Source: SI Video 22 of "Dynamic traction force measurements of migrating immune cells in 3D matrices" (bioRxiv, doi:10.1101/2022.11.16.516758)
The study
The authors develop a method (Saenopy) to compute the forces that cells exert on a surrounding 3D fibre network from time-lapse image stacks, and apply it to natural killer (NK) cells and other cell types.

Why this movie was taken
It shows one cell and the fibres around it together in 3D. A human NK92 cell (green, calcein stain, segmented by thresholding) is embedded in a 1.2 mg/ml collagen gel (brown, confocal reflection, filtered to highlight fibres). No drug treatment is mentioned. Transparency of cell and collagen follows image intensity. Coloured arrows, when drawn, show matrix deformation; the colour bar runs from 0 to 0.8 µm. The white outline is the imaged volume, 123 × 123 × 40 µm; the box at upper right is an enlarged view of the cell region. One stack per minute; the clock at upper left is in minutes, from 00 to 46. After the time series, a forward-backward sequence of consecutive images is shown, so time does not advance steadily there. No scale bar.

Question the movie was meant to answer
How do the cell's position and shape change over time, and does the surrounding collagen deform, and if so when and where?

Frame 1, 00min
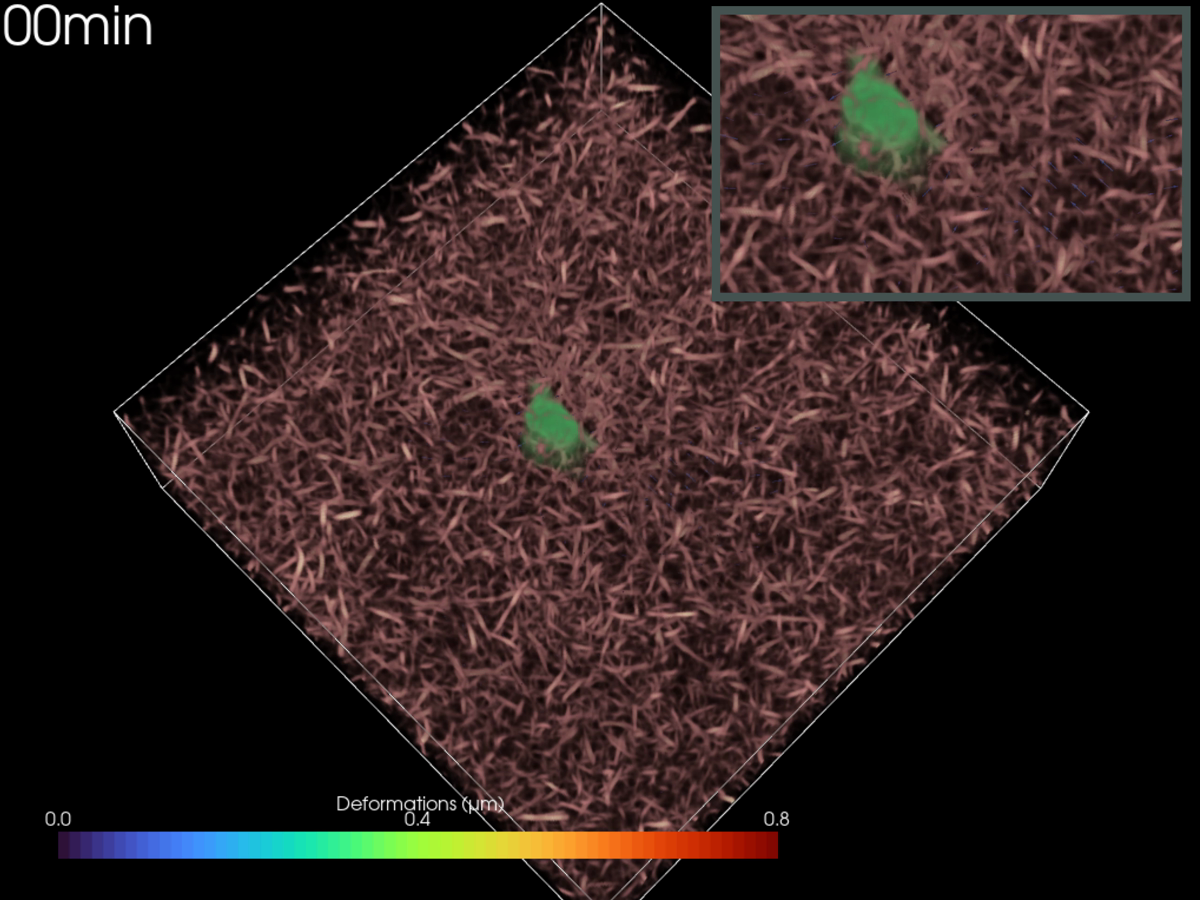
A human NK92 cell, a natural killer lymphocyte line, sits inside a network of collagen fibrils, a simplified stand-in for the connective tissue that NK cells search for infected or tumour cells. Calcein is retained by living cells with intact membranes and fills the cytoplasm, so it reports the cell's viability and shape, but not its actin, myosin or adhesions. Lymphocytes in other 3D gels usually move in an amoeboid way: actin drives protrusions at the front, actomyosin contraction squeezes the body and stiff nucleus through pores, and adhesion is often weak and brief. Such a cell could thread through gaps with little force, or grip the fibres and pull. The collagen can distinguish these, because a pulling cell draws fibres toward itself and a pushing one displaces them outward.

At the start the cell is compact, roughly 10–15 µm across, with one tapered end and a small side projection, so it is already mildly polarised, though one frame cannot say which end leads. Fibres around it point in many directions, without obvious alignment toward the cell. The few deformation arrows are tiny, near zero on the scale, and also occur away from the cell, so they are probably measurement background, with no clear sign of pulling yet.

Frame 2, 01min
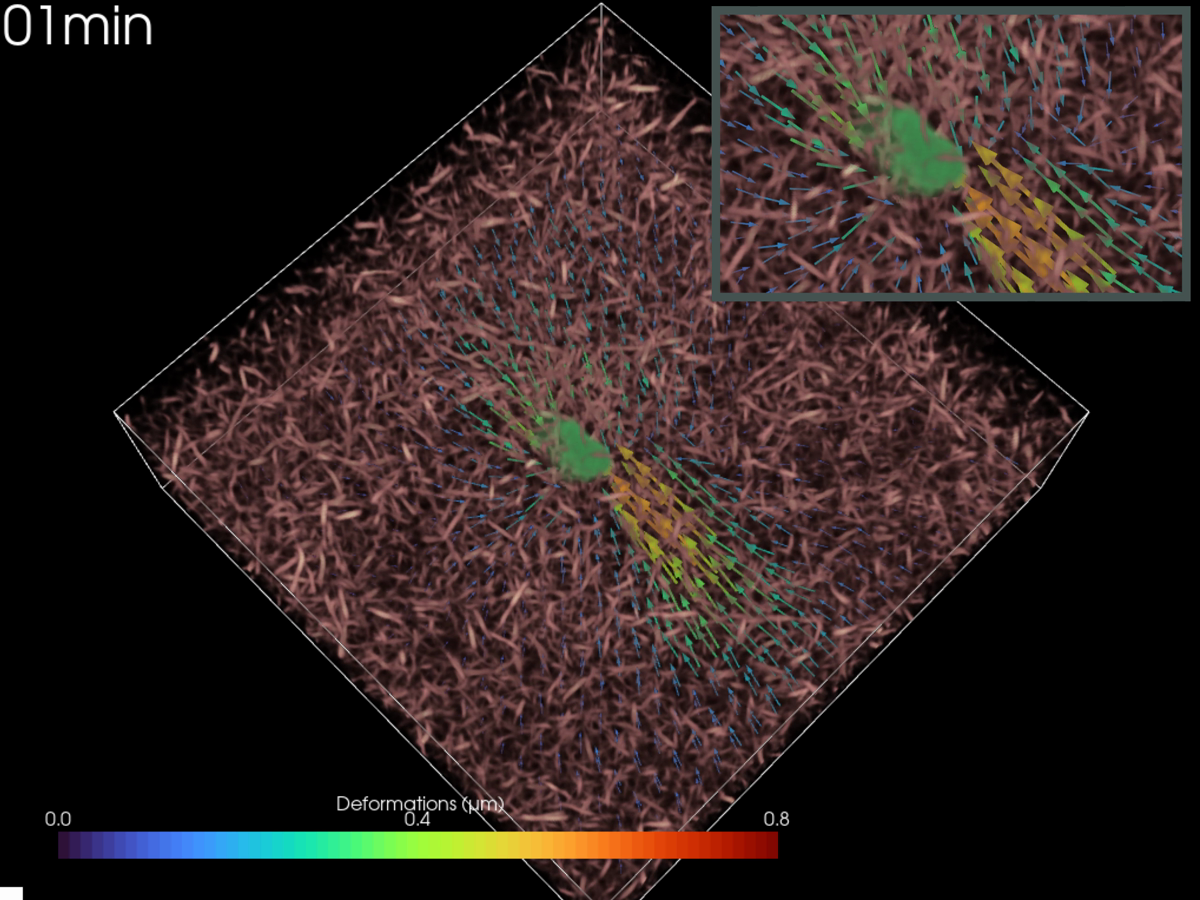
The cell grips the collagen and contracts, pulling itself forward. Within one minute its body advances about 7–8 µm, more than half its own length, with the tapered end trailing and the side bearing the small projection leading. Fibres ahead are drawn back toward it by up to about 0.5–0.6 µm, fibres behind are drawn forward by about 0.3–0.4 µm, and those at the flanks move inward only slightly. This is a contractile force pair along the migration axis. Pushing through a pore would have driven the front fibres away, so amoeboid squeezing alone cannot explain the step.

Probably the leading protrusion attached to fibres, perhaps through integrins, and actomyosin then shortened the cell between its front and rear grips. The inward shift is still measurable about 50 µm from the cell, consistent with collagen networks, which stiffen under strain (PMC4348423) and so can carry force far. This pull was added within about a minute. The near-absent arrows at 00 min do not prove that the gel was relaxed before, because the first stack has no earlier one to be compared with.

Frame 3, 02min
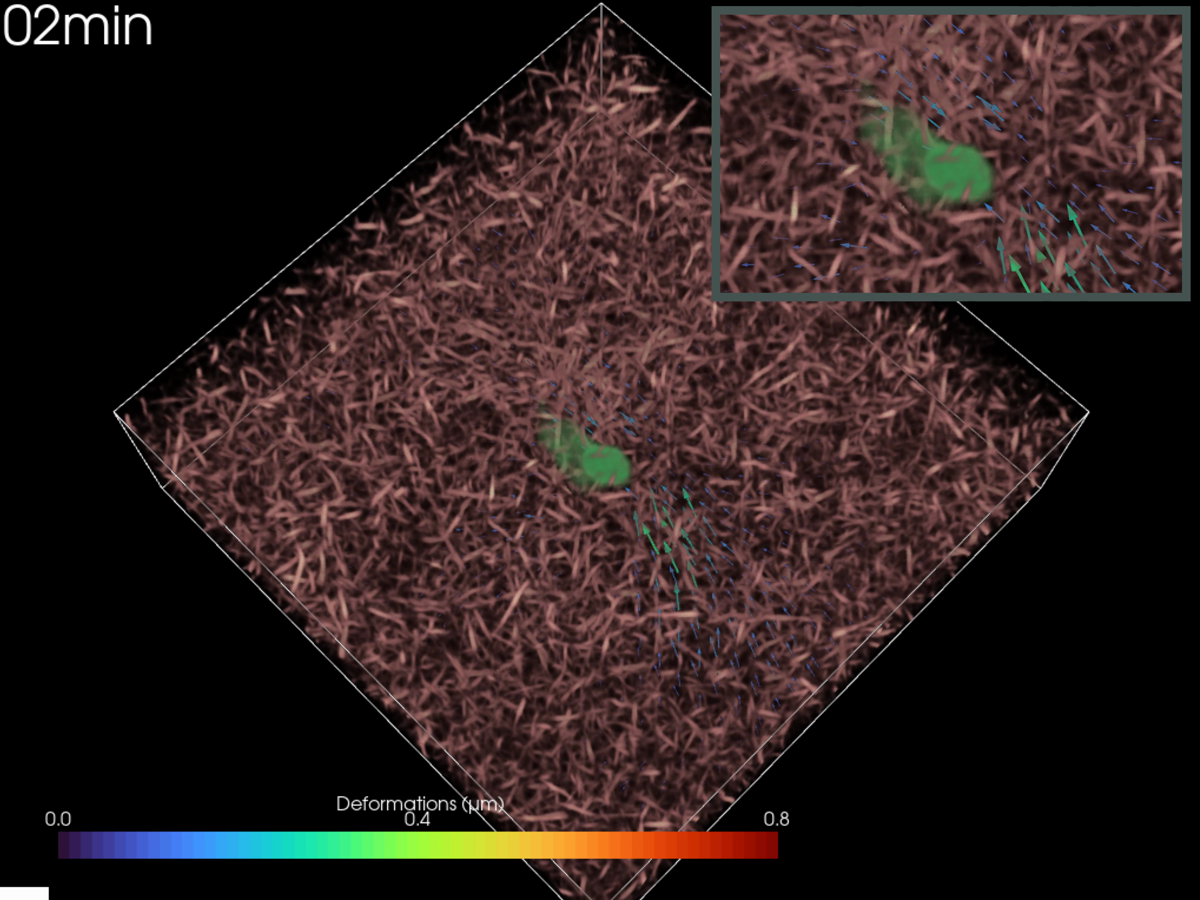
The NK cell holds its pull on the matrix and adds a little to it while its front keeps advancing. The arrows are smaller, about 0.2–0.35 µm ahead and almost nothing behind, but the fibres themselves have not sprung back. Compared with 01 min they sit on average about 0.1 µm further in ahead and slightly further in behind; compared with 00 min they are about 0.5 µm in ahead and 0.25 µm in behind. The arrows therefore report the change since the previous minute, and smaller arrows mean that contraction is slowing, not that tension has been released. Maintained displacement so soon after the pull fits continued grip, although fibres that slid or were rearranged would also stay put.

The front moves forward by roughly 3–4 µm while the rear hardly moves, stretching the cell into a rounded, calcein-dense front lobe and a fainter rear joined at a shallow waist. Probably the bulk of the cytoplasm, perhaps with the nucleus, has been driven forward past a tight spot, leaving a thinner or deeper-lying tail still to be retracted. Without a nuclear label, this remains a guess.

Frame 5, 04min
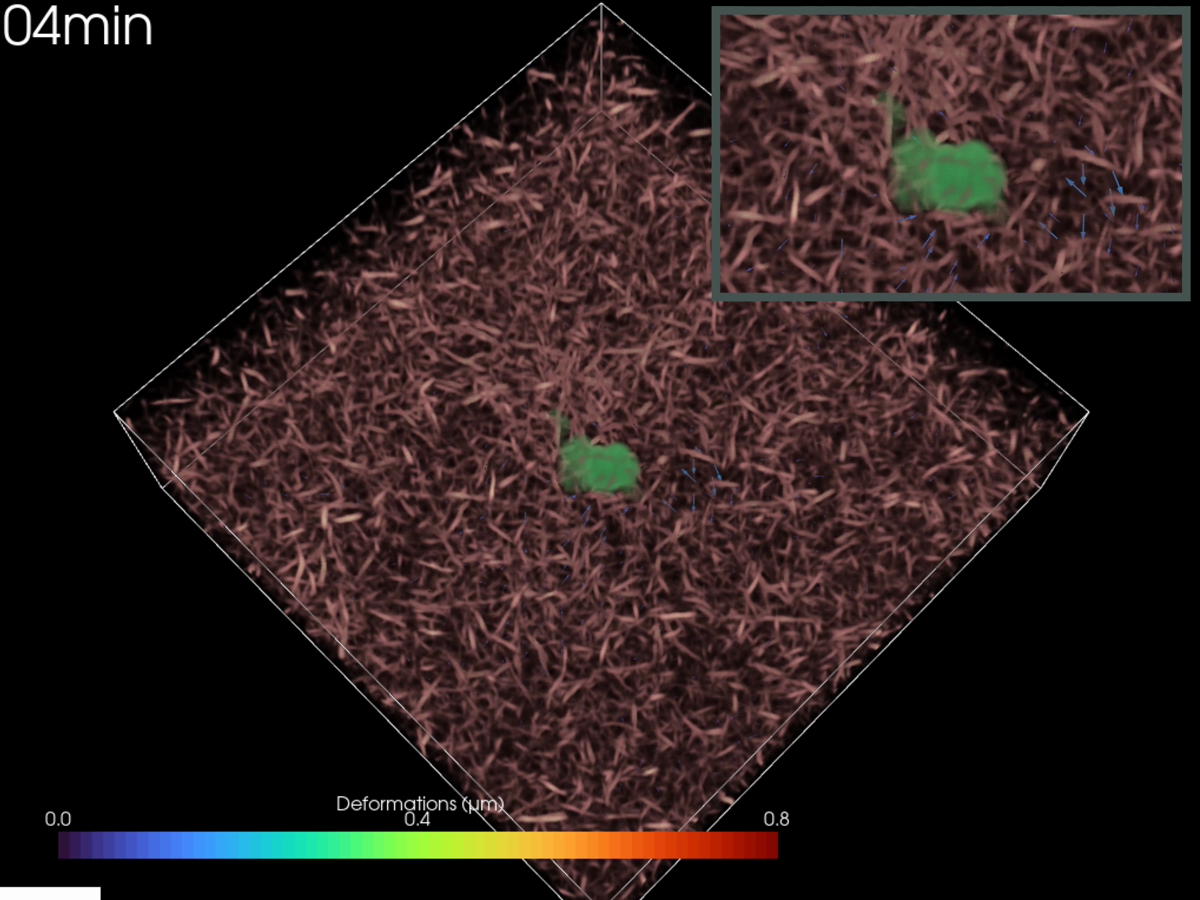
The NK cell gathers in its rear while its front nearly stalls. Over two minutes the front gains only about 1–2 µm, as the broad, faint rear narrows into a thin strand and most of its calcein-filled volume joins the main body, now about 14 µm long. This supports the earlier idea that a tail remained to be retracted. Probably cortical actomyosin drives cytoplasm forward, leaving a uropod-like remnant, perhaps caught on fibres or in a pore.

Retraction changes the load on the collagen very little. At 03 min fibres ahead and to one side shift toward the cell by a further 0.15–0.2 µm at most, while a patch at one flank shifts outward by about 0.2–0.25 µm. The body may be pushing there, but local slippage or measurement error could also explain it. By 04 min only scattered shifts near 0.1 µm remain. These quiet arrows mean that the matrix has stopped moving, not that it has relaxed: the fibres ahead and behind stay displaced toward the cell from where they lay at 00 min. The burst of pulling has ended, but its effect on the matrix is held.

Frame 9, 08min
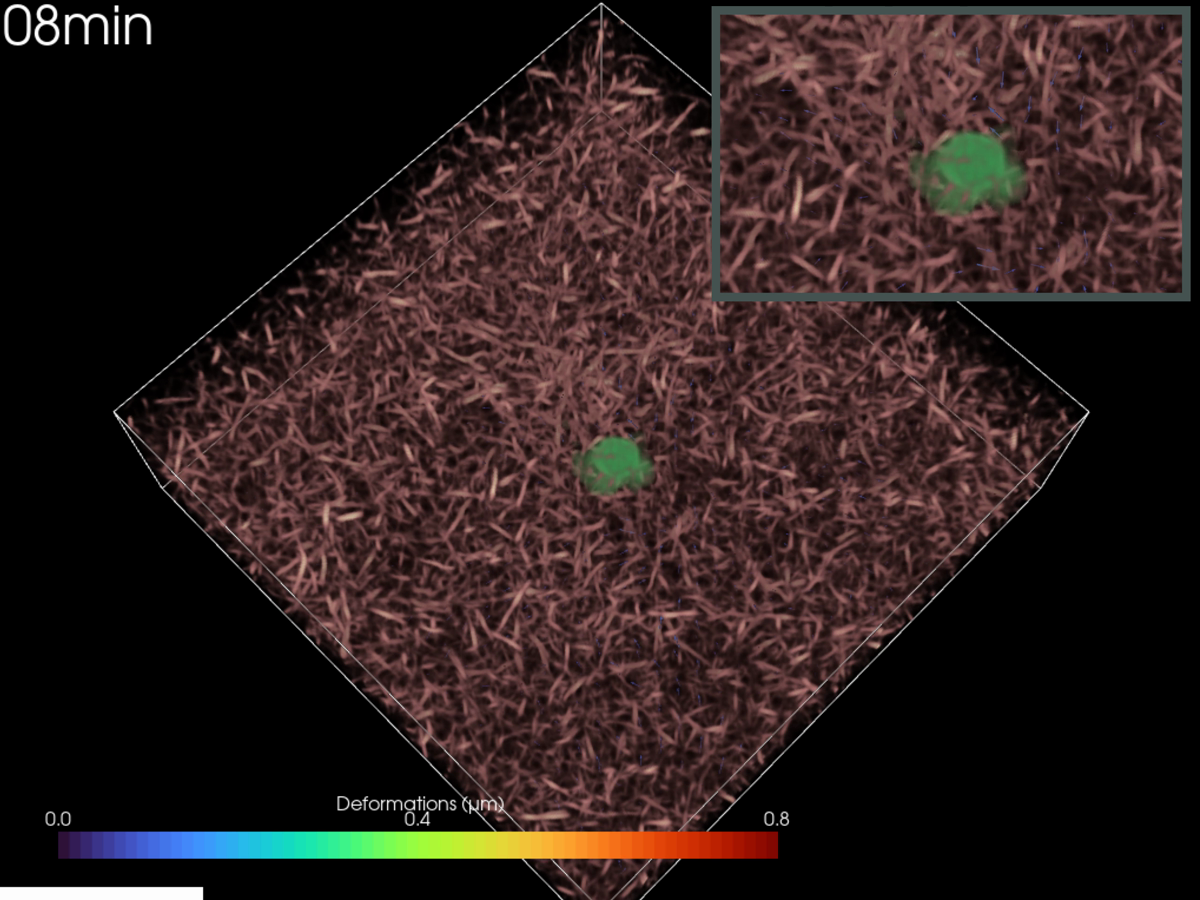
The NK cell finishes retracting its rear and rounds up, pausing between migration steps. Its thin strand thickens into a stub at 05 min, shrinks by 06 min and is gone by 08 min, leaving a compact body about 13 µm across including its faint margin, while the front gains only about 2 µm in four minutes, compared with 7–8 µm in the first minute. The remnant was therefore drawn back into the cell rather than shed. Probably cortical actomyosin tension reeled it in and rounded the cell once polarity weakened. Faint, blunt projections persist around the edge, and one appears briefly at the flank at 05 min, so the cell may be probing several pores without committing to a direction.

At 05–06 min some fibres shift slightly further toward the cell, by about 0.1 µm, and by 08 min almost nothing moves. The collagen pulled in during the first minutes does not spring back while the cell rounds up, and even creeps slightly further inward. Because this creep is about as large 50 µm away as close by, slow settling of the gel may contribute. Rounding up thus does not by itself release the matrix; held tension or rearranged fibres could keep it displaced.

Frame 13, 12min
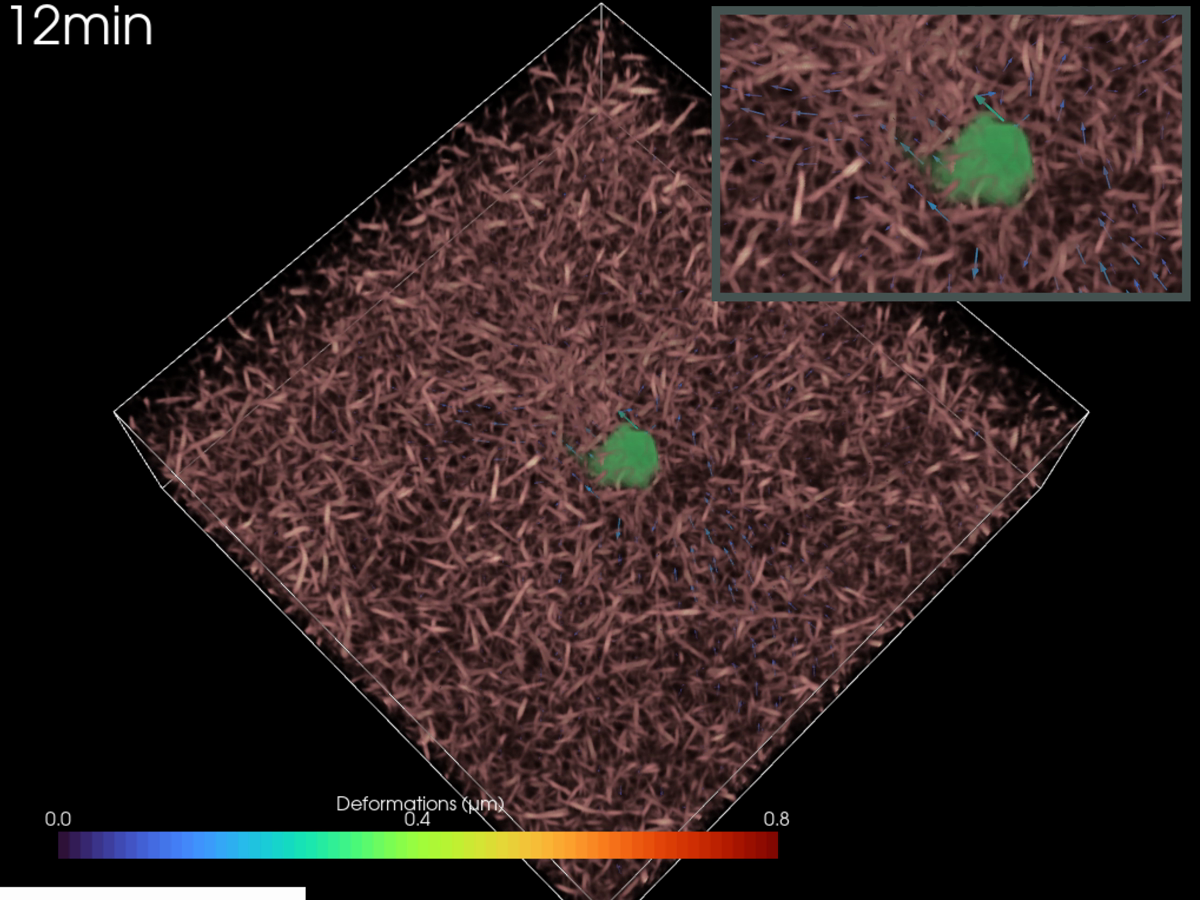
The NK cell ends its pause and takes a second, smaller step, changing shape before it loads the matrix. It stays compact at 09 min. By 10 min most of its calcein-filled volume sits in a pointed leading lobe ahead of a fainter rear, with almost no new collagen displacement. Probably actin protrusion and cytoplasmic flow repolarise it through an open pore.

At 11 min it contracts: fibres just behind shift toward it by about 0.2–0.3 µm, while those ahead and to one side shift inward by less at any one point but over a wide area. The 01 min pulse was therefore not isolated. This one is weaker, and adds to collagen that was still drawn in from before. By 12 min the body has moved about 2 µm since 08 min and part of the faint rear is drawn in.

Close behind and at the flanks, fibres shift outward at 12 min by up to about 0.3 µm, while a weak inward shift continues ahead. Since the arrows follow minute-to-minute change, this fits a local loss of grip and elastic recoil at the rear while the front keeps pulling, though the rounding body could also nudge nearby fibres.

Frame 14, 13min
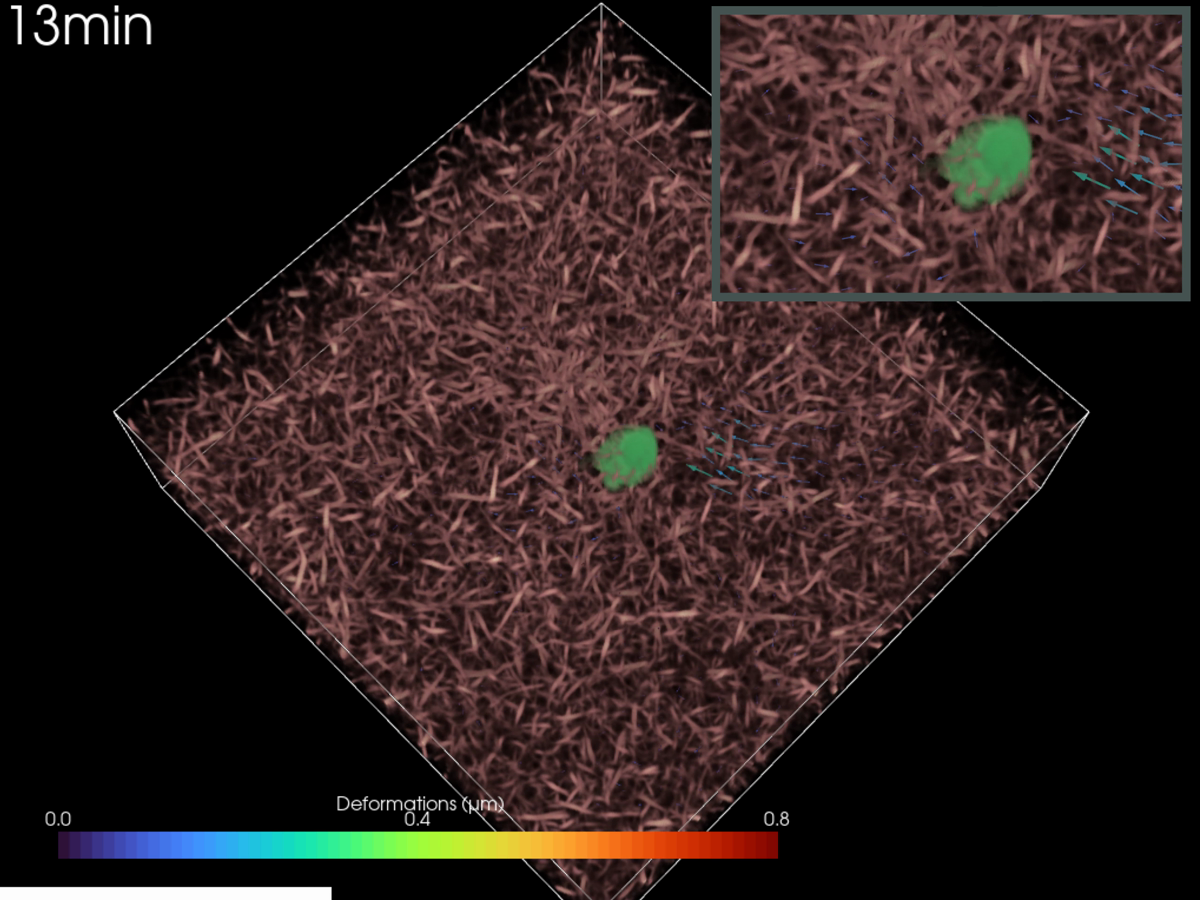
The NK cell pulls on the matrix again, this time before any visible advance. Collagen ahead shifts back toward it by a further 0.25–0.3 µm, strongest roughly 5–15 µm beyond its edge and fading over tens of micrometres, while fibres behind shift toward it by only about 0.1 µm. The body stays in place, its faint rear margin shrinks slightly, and a small blunt lobe forms at the rear flank.

This is a third inward pull, weighted to the front. It continues the one at 11 min: between 10 and 13 min fibres ahead come in by about 0.3 µm on average, most strongly near the cell, as expected if the cell is the source. Probably a leading protrusion has gripped fibres while the body remains held by its surroundings. Because the strongest shifts lie beyond the segmented edge, the grip may be through an extension too thin or dim to pass the calcein threshold, though force transmitted along connected fibres could also explain it.

The outward arrows of 12 min are gone, which means only that those fibres have stopped moving outward; it does not separate recoil from pushing.

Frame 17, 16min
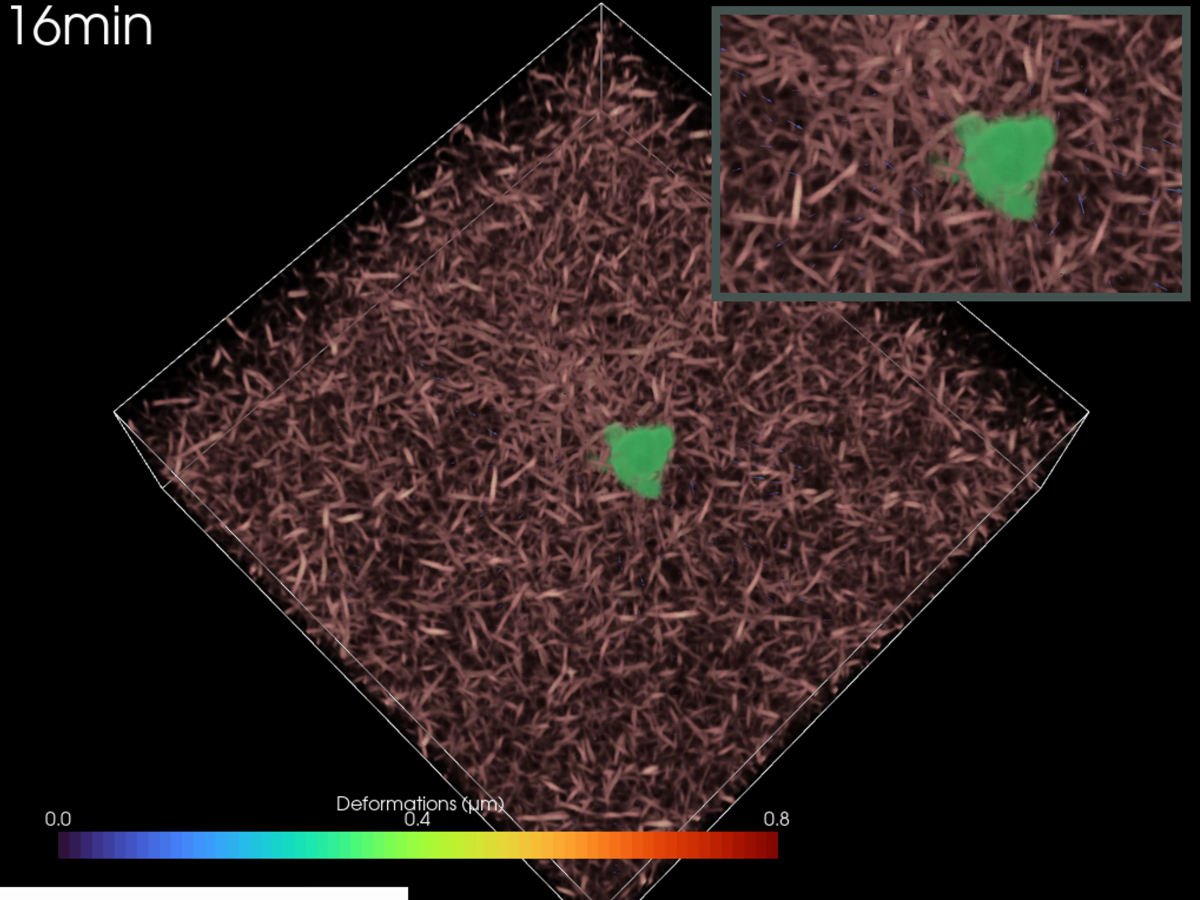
The NK cell relaxes part of its grip on the matrix, rounds up, then sends out several blunt protrusions. At 14 min fibres ahead reverse and shift away from the cell. The strongest outward shifts, about 0.25–0.35 µm, lie on two opposite sides along the axis of the 01 min pull, and extend tens of micrometres. Those fibres had been drawn in during the first minutes and again at 11 min, so elastic recoil of stored tension explains them without any pushing. The recoil is partial: average shifts back are about 0.1–0.2 µm, so most of the accumulated inward displacement remains. The rest is either tension still held by the cell or lasting rearrangement of the fibres.

By 15 min the matrix hardly moves and the ragged rear is mostly drawn into a nearly smooth sphere, probably through cortical tension. At 16 min the cell becomes three-cornered, with lobes at both front flanks and one at the rear, while its leading edge gains only about 2–3 µm over the interval. Probably actin growth or pressure-driven blebbing extends them into neighbouring pores. Almost no new deformation accompanies the lobes, which suggests exploration before firm gripping, with no single leading side chosen.

